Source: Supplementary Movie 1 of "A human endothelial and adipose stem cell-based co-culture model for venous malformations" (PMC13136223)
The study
The authors co-culture human adipose tissue-derived stem cells (hASCs) with human endothelial cells carrying different forms of the receptor TIE2, including the L914F mutation that causes venous malformations, to build an in vitro disease model.

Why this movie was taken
It is the control, with hASCs and HUVECs (human umbilical vein endothelial cells) transduced with GFP only, without TIE2 overexpression. Green is GFP and marks the HUVECs; the hASCs carry no label and are not seen. hASCs were seeded on a thin fibrin gel and HUVECs on top; vascular stimulation medium was added the next day. Confocal z-stacks (10x objective) are shown as maximum intensity projections, one every 20 min, from just after endothelial seeding for five days. Single view assembled from tiles; some tiles are black in the last frame. The printed clock runs from 0.0 to 120.3 h. Scale bar 200 µm. The authors added an arrow and a frame as annotations at 89.1 h.

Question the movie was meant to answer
How do control endothelial cells behave and arrange themselves over five days in co-culture with hASCs?

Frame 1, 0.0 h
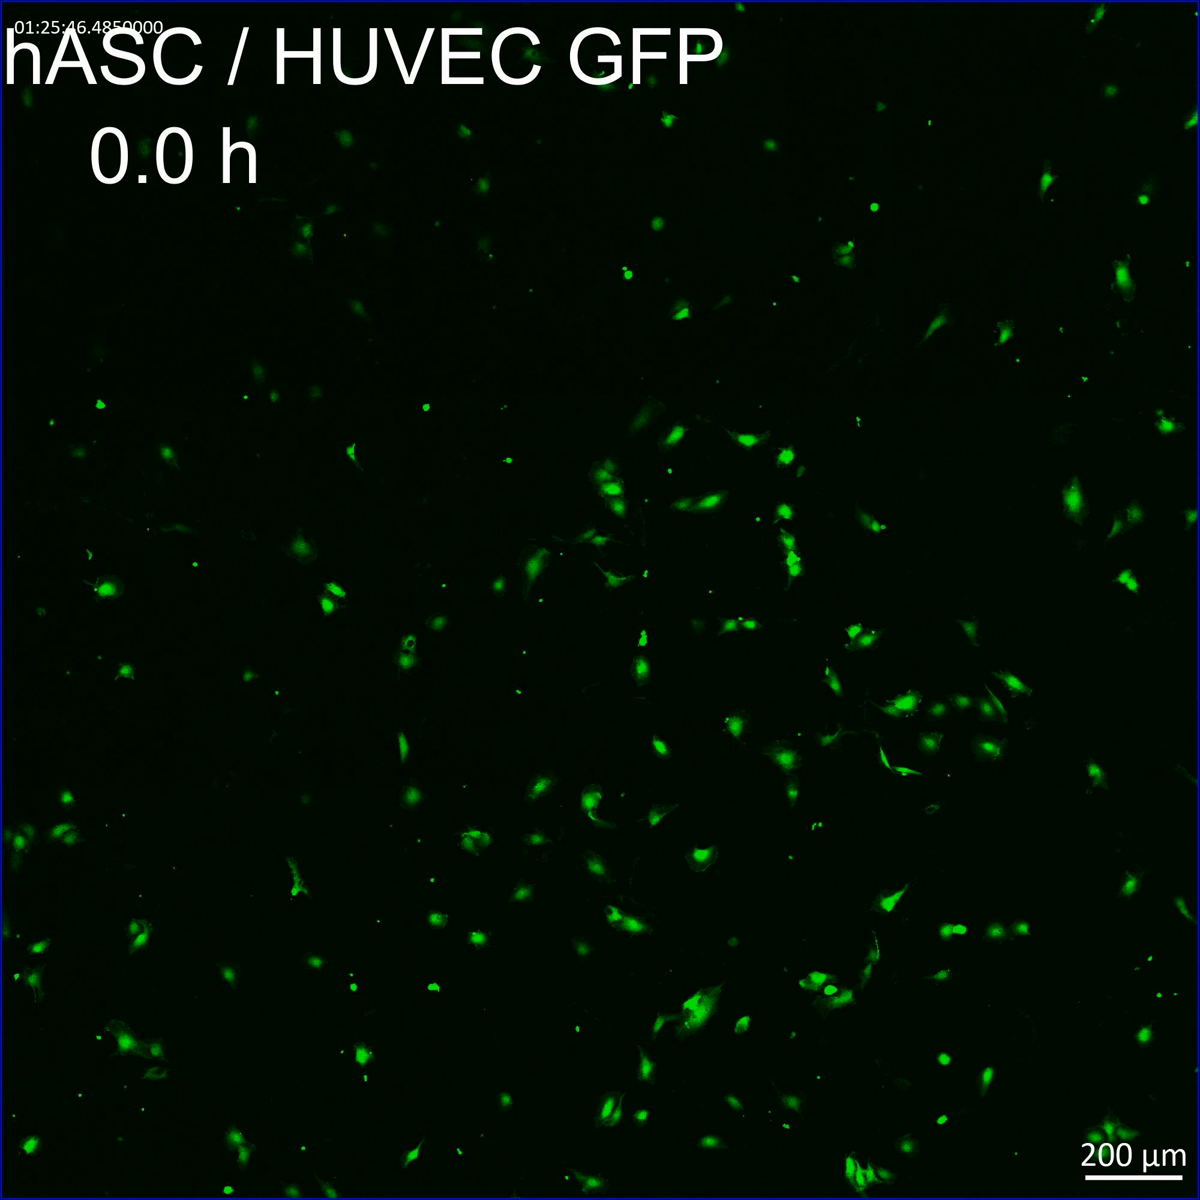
Human umbilical vein endothelial cells, filled with GFP, have just been laid over adipose stem cells on a thin fibrin gel. The stem cells are unlabelled, so the dark ground between endothelial cells is probably not empty. In other co-cultures, mesenchymal cells of this kind secrete VEGF, HGF and angiopoietin-1, deposit matrix and take on pericyte-like roles. Endothelial cells respond by migrating, joining through VE-cadherin and lining up into cords that can form lumens. TIE2, the angiopoietin receptor, tunes their survival and junction stability. Because these cells carry no added TIE2, the movie sets the baseline against which the L914F mutant can be judged, and the stimulation medium comes only the next day.

At present the endothelium is a scatter of individuals, with no network. Most cells stand alone, or in pairs and short rows that could be seeding clumps or early contacts. Attachment is under way but uneven: some cells are still compact and round, many have flattened with a thin skirt around a thick, bright centre, and a few have stretched into spindles with fine processes, probably beginning to polarise. Small bright specks are likely debris or dying cells from plating. GFP level differs between cells, probably reflecting uneven transduction as well as cell thickness.

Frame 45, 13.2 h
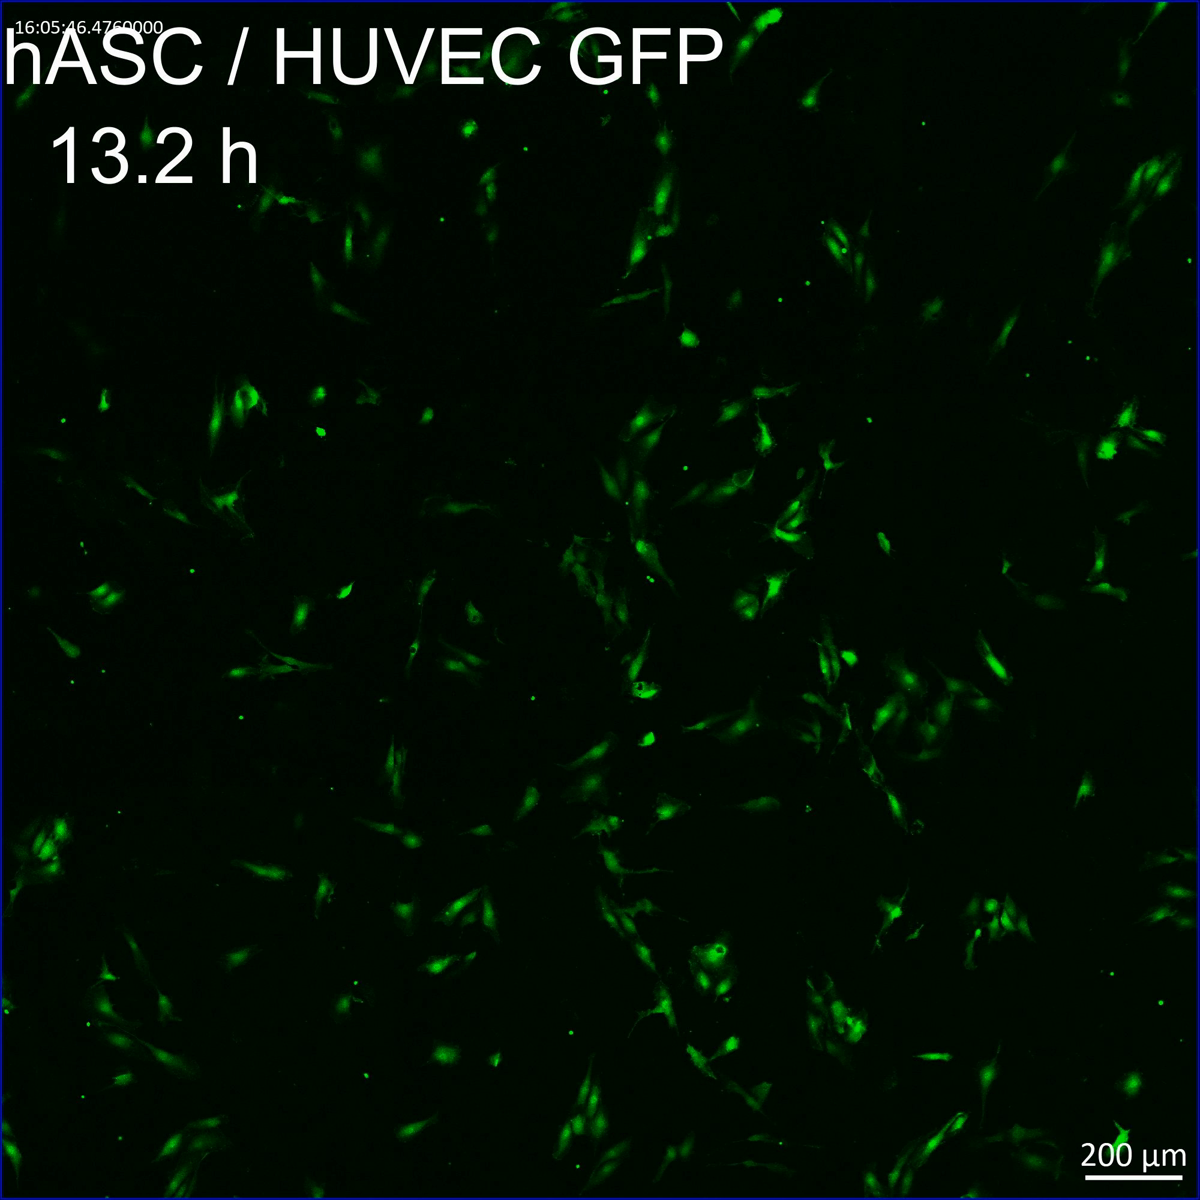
The endothelial cells have gone from settling to migrating and are starting to sort into multicellular groups. Within the first 2–5 h most compact cells flattened and drew out into spindles, so their GFP is spread through thinner bodies. This fits integrin adhesion followed by Rac- and Rho-driven front–rear polarity, though neither is labelled.

From then on the cells kept changing neighbours. Rows seen at about 4–5 h, below the centre, were later rearranged, while a file to their right, evident by 6.6 h, lengthened and still holds as an end-to-end chain. Another chain formed lower down by 11–13 h, and elsewhere cells gather side by side in small islands. Early contacts are therefore reversible, and only some last, probably where VE-cadherin junctions mature.

Stem-cell tracks, matrix or secreted cues may guide this alignment, but the hASCs are invisible. It probably precedes the stimulation medium, so seeding conditions alone may suffice to start it. There is still no connected network.

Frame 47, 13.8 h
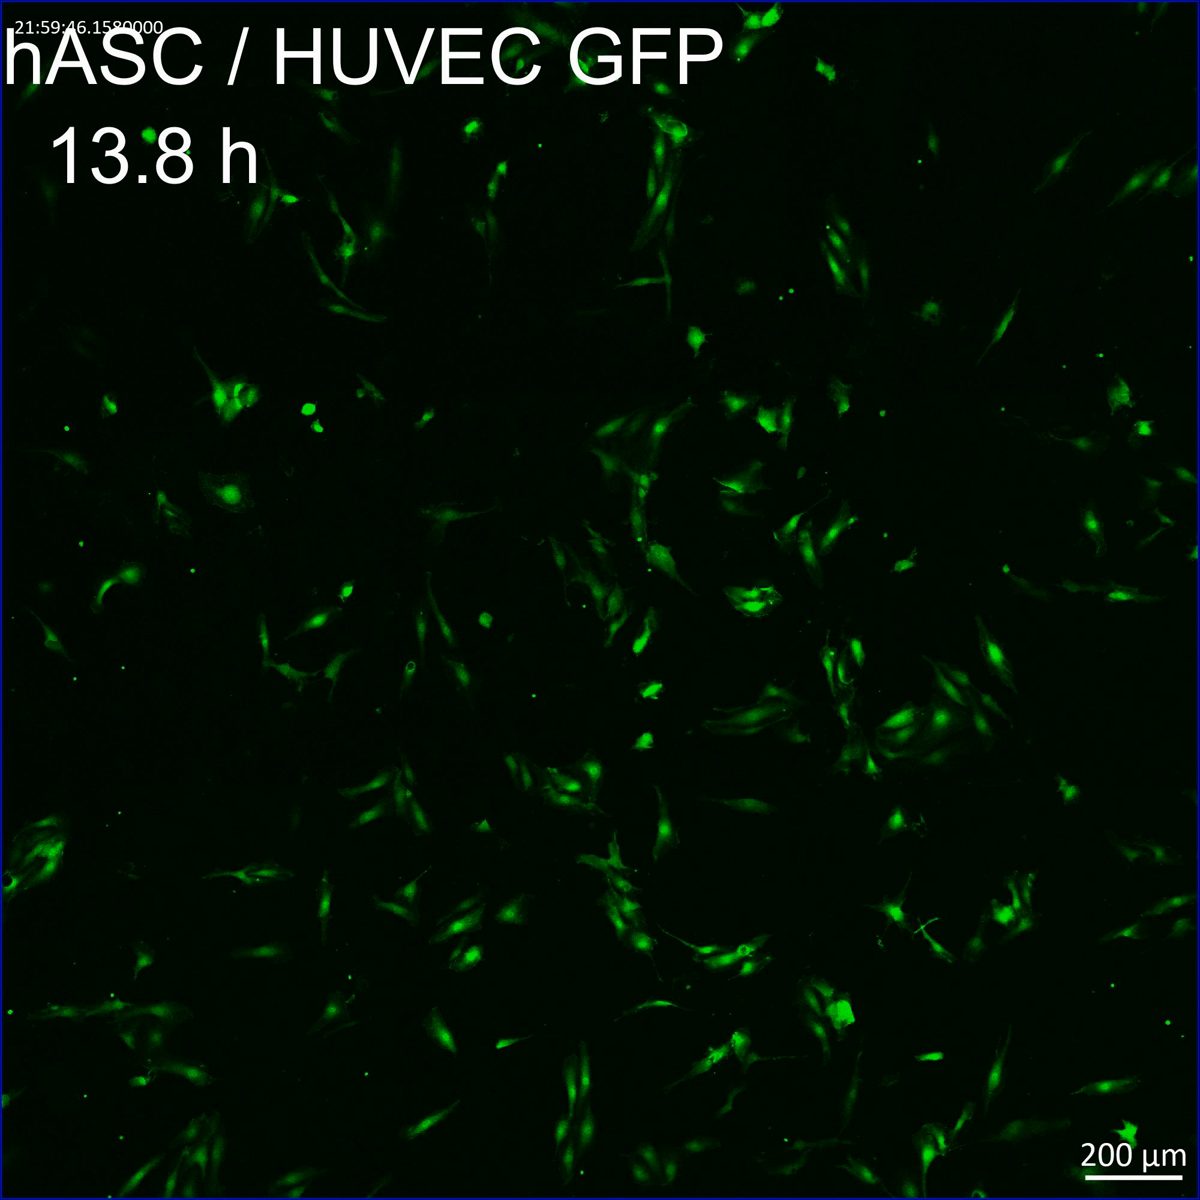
The endothelial cells are still exchanging neighbours and favour compact, side-by-side groups over long files. The chain right of centre has lost its lower end, leaving a tighter group. The lower chain keeps a cluster at its top, but its lower file has broken up. So neither chain lasted as the 13.2 h note implied, probably because their contacts were too immature to resist the pull of migrating cells. Meanwhile the island right of centre persists as a fan of roughly parallel, spread spindles. Two compact, bright cells near the centre barely moved, perhaps because they are poorly spread.

This was not a 20-minute burst: the small acquisition timestamp advances by about 5.9 h, against 0.6 h on the printed clock, and individual cells cannot be followed across the gap. The scan broke off partway at 13.5 h, leaving black tiles, and resumed with no measurable shift or turn of the field. The culture was therefore probably not lifted out, so a paused acquisition is likelier than a medium change. The cells had hours to rearrange, yet there is still no connected network.

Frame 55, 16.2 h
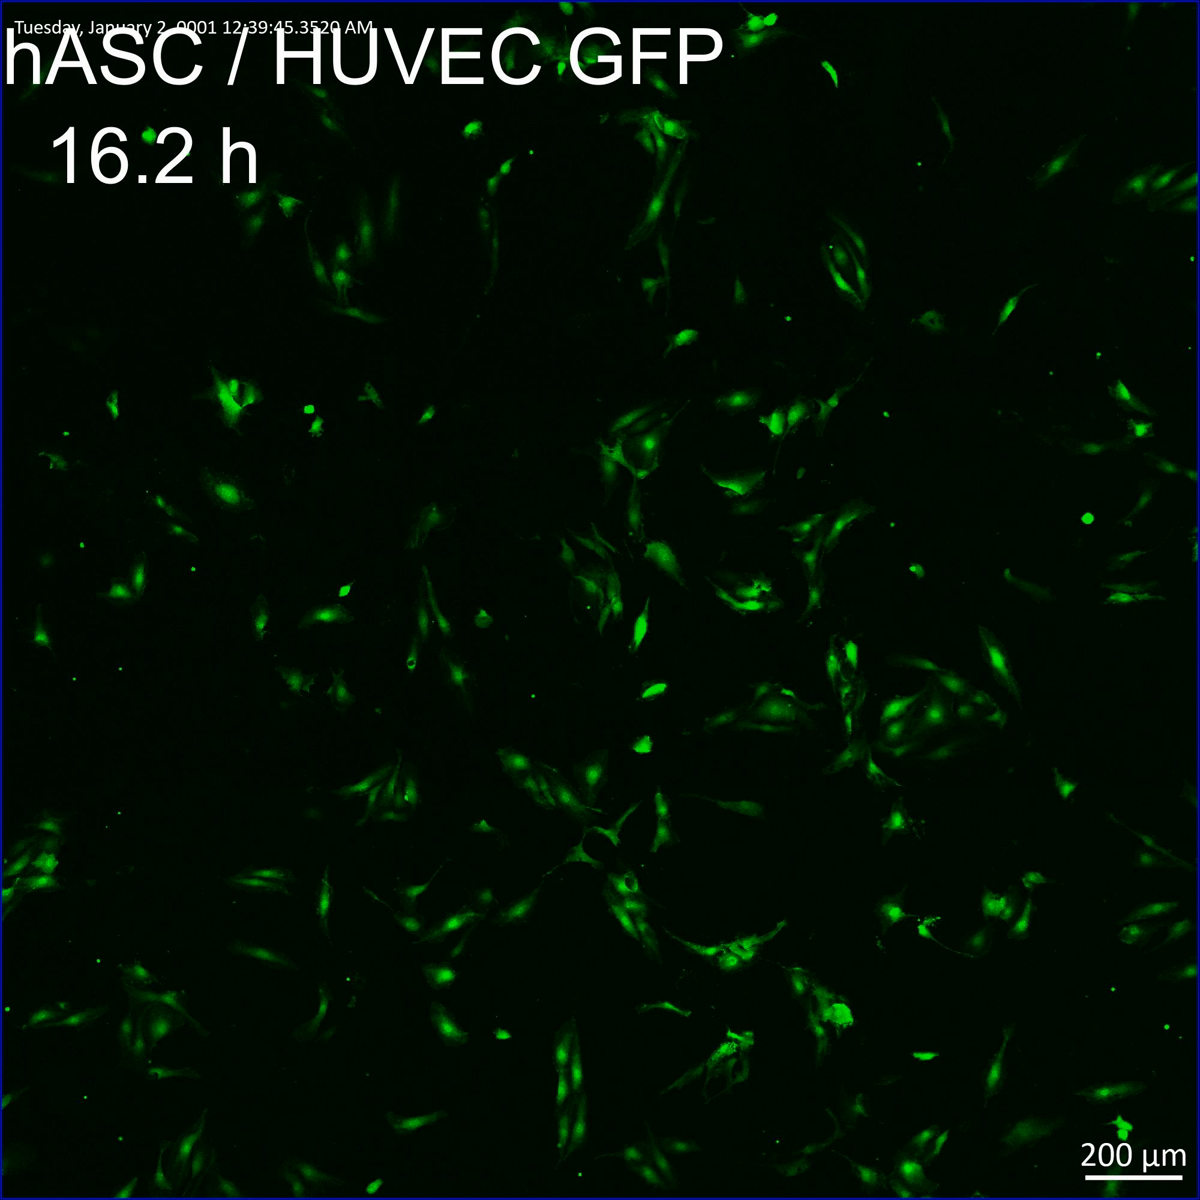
The endothelial cells are remodelling contacts within and between small groups, still without a connected network. In the lower chain, the flat cells at the top drew out thin arms by 14.7 h and pulled away from the group below by about 15 h. Two of them still appear joined by a fine strand at 16.2 h, arched around a rounded gap, so the cluster that seemed to persist in the last note was also unstable. The strand may be a stretched junction or overlapping protrusions.

Other contacts hold: the island right of centre has become more compact, and spindles in the upper right have packed into a lens-shaped cluster, two curving around a flatter cell between them.

Cells are also dividing. Just below the centre, a lone spindle shortens, becomes round at 15.6 h and appears as two daughters at 15.9 h, which lie end to end at 16.2 h. At the centre, another cell is round at 14.7 h and constricted at 15.0 h before it flattens, probably also a mitosis. Proliferation therefore adds cells alongside migration, and can by itself produce short rows.

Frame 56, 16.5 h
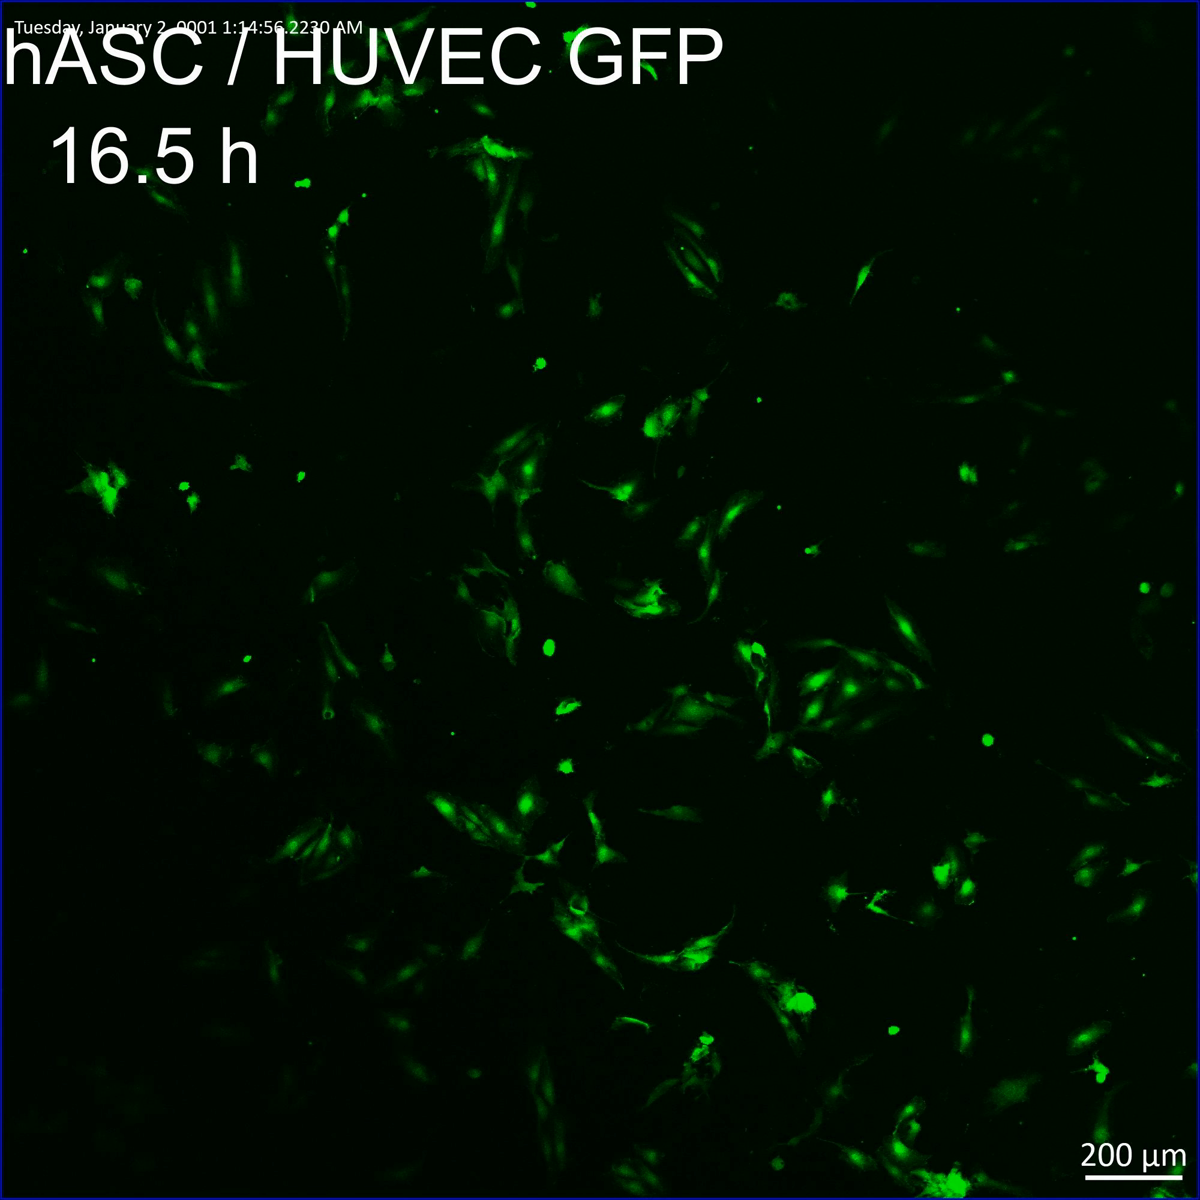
The endothelial cells mostly kept their groups over this interval; what moved was the dish. Cells across the whole field shifted together, as in a rigid turn of about 9° with neighbours preserved, so this is not migration. The acquisition timestamp advances about 35 min, and the culture was probably lifted out and replaced, plausibly for the change to stimulation medium, though the movie does not show it. Dimmer cells toward the left and upper right probably reflect changed focus or tilt, not GFP loss.

Allowing for the turn, the island right of centre and the lens-shaped cluster in the upper right are intact. Some isolated cells did change: the bright spindle near the centre and a few others became compact or round. They may have retracted through actomyosin contraction after handling, or be entering mitosis. One cell that was round before the step, toward the right, now appears as two adjoining bodies and has probably divided. The two arched cells also shortened their arms but remain close. There is no visible network response yet.

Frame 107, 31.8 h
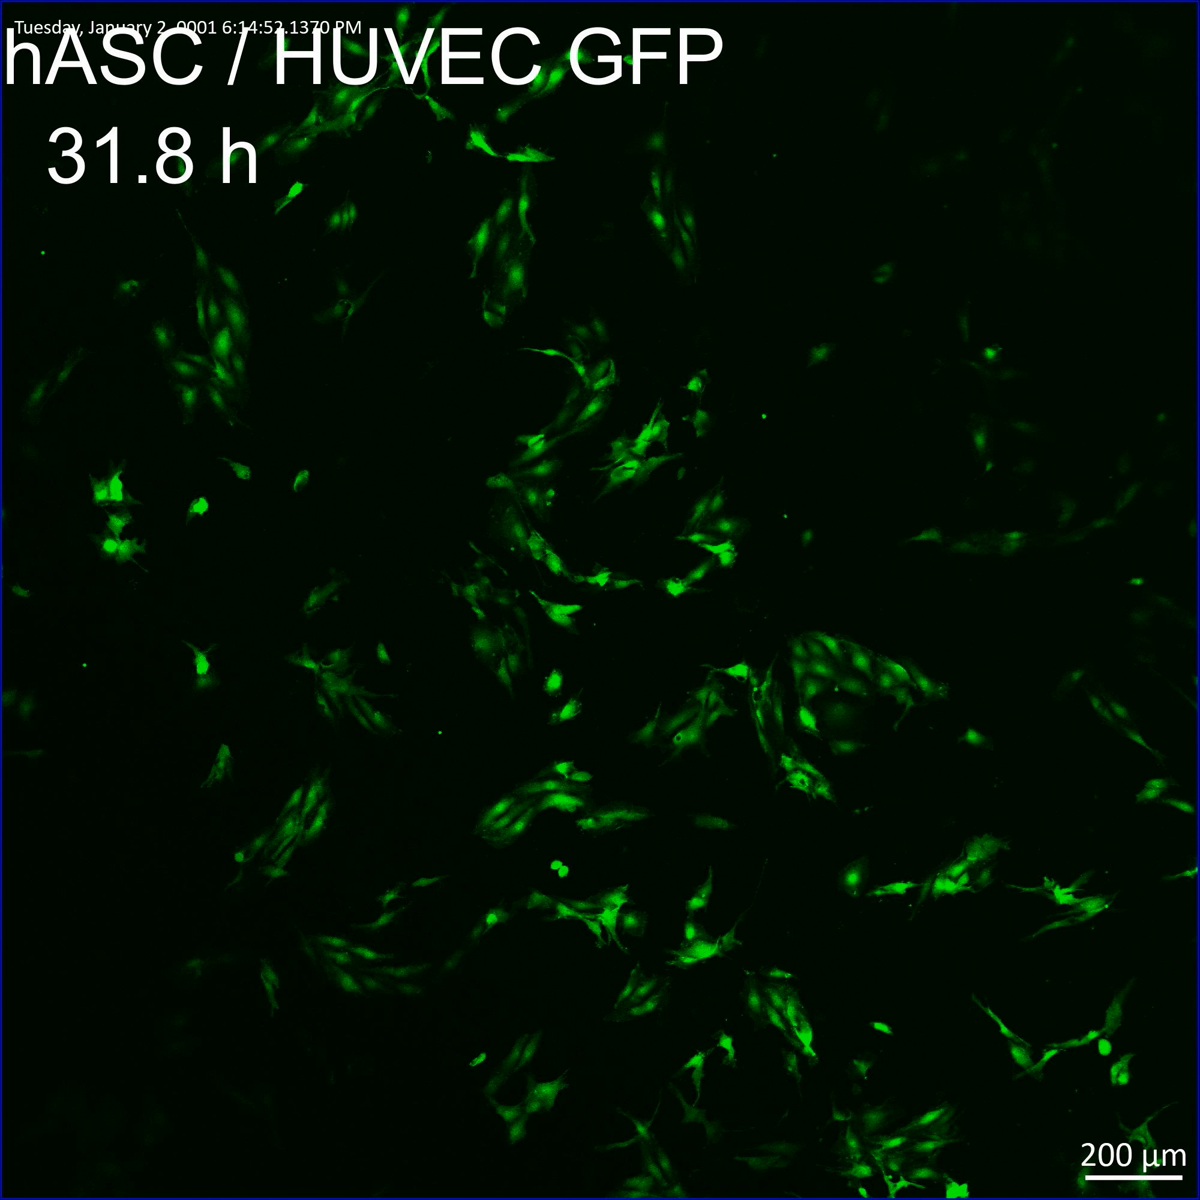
The endothelial cells are building larger cohesive groups by joining neighbours and probably by dividing. Most loose spindles near them have been absorbed. The island right of centre packed into a dense, smooth-edged sheet of parallel cells by 24 h, then bent around a dimmer patch below it, perhaps thinner cells. The upper-left group likewise tightened. Such lasting cohesion would fit maturing VE-cadherin junctions, though none is labelled.

From about 26.7 h, cells above the centre also lined up end to end into an arc whose two sides nearly meet, and files formed at the right. Cord-like alignment is therefore appearing alongside islands, perhaps helped by stimulation medium, but no connected network exists.

A ring below the centre widened by 24 h, then collapsed into branching cells, so it was no stable lumen. Paired round bodies at 29.4 and 31.8 h suggest mitoses. The cell that rounded near the centre was probably recovering, since a spindle occupied its place by 19.2 h.

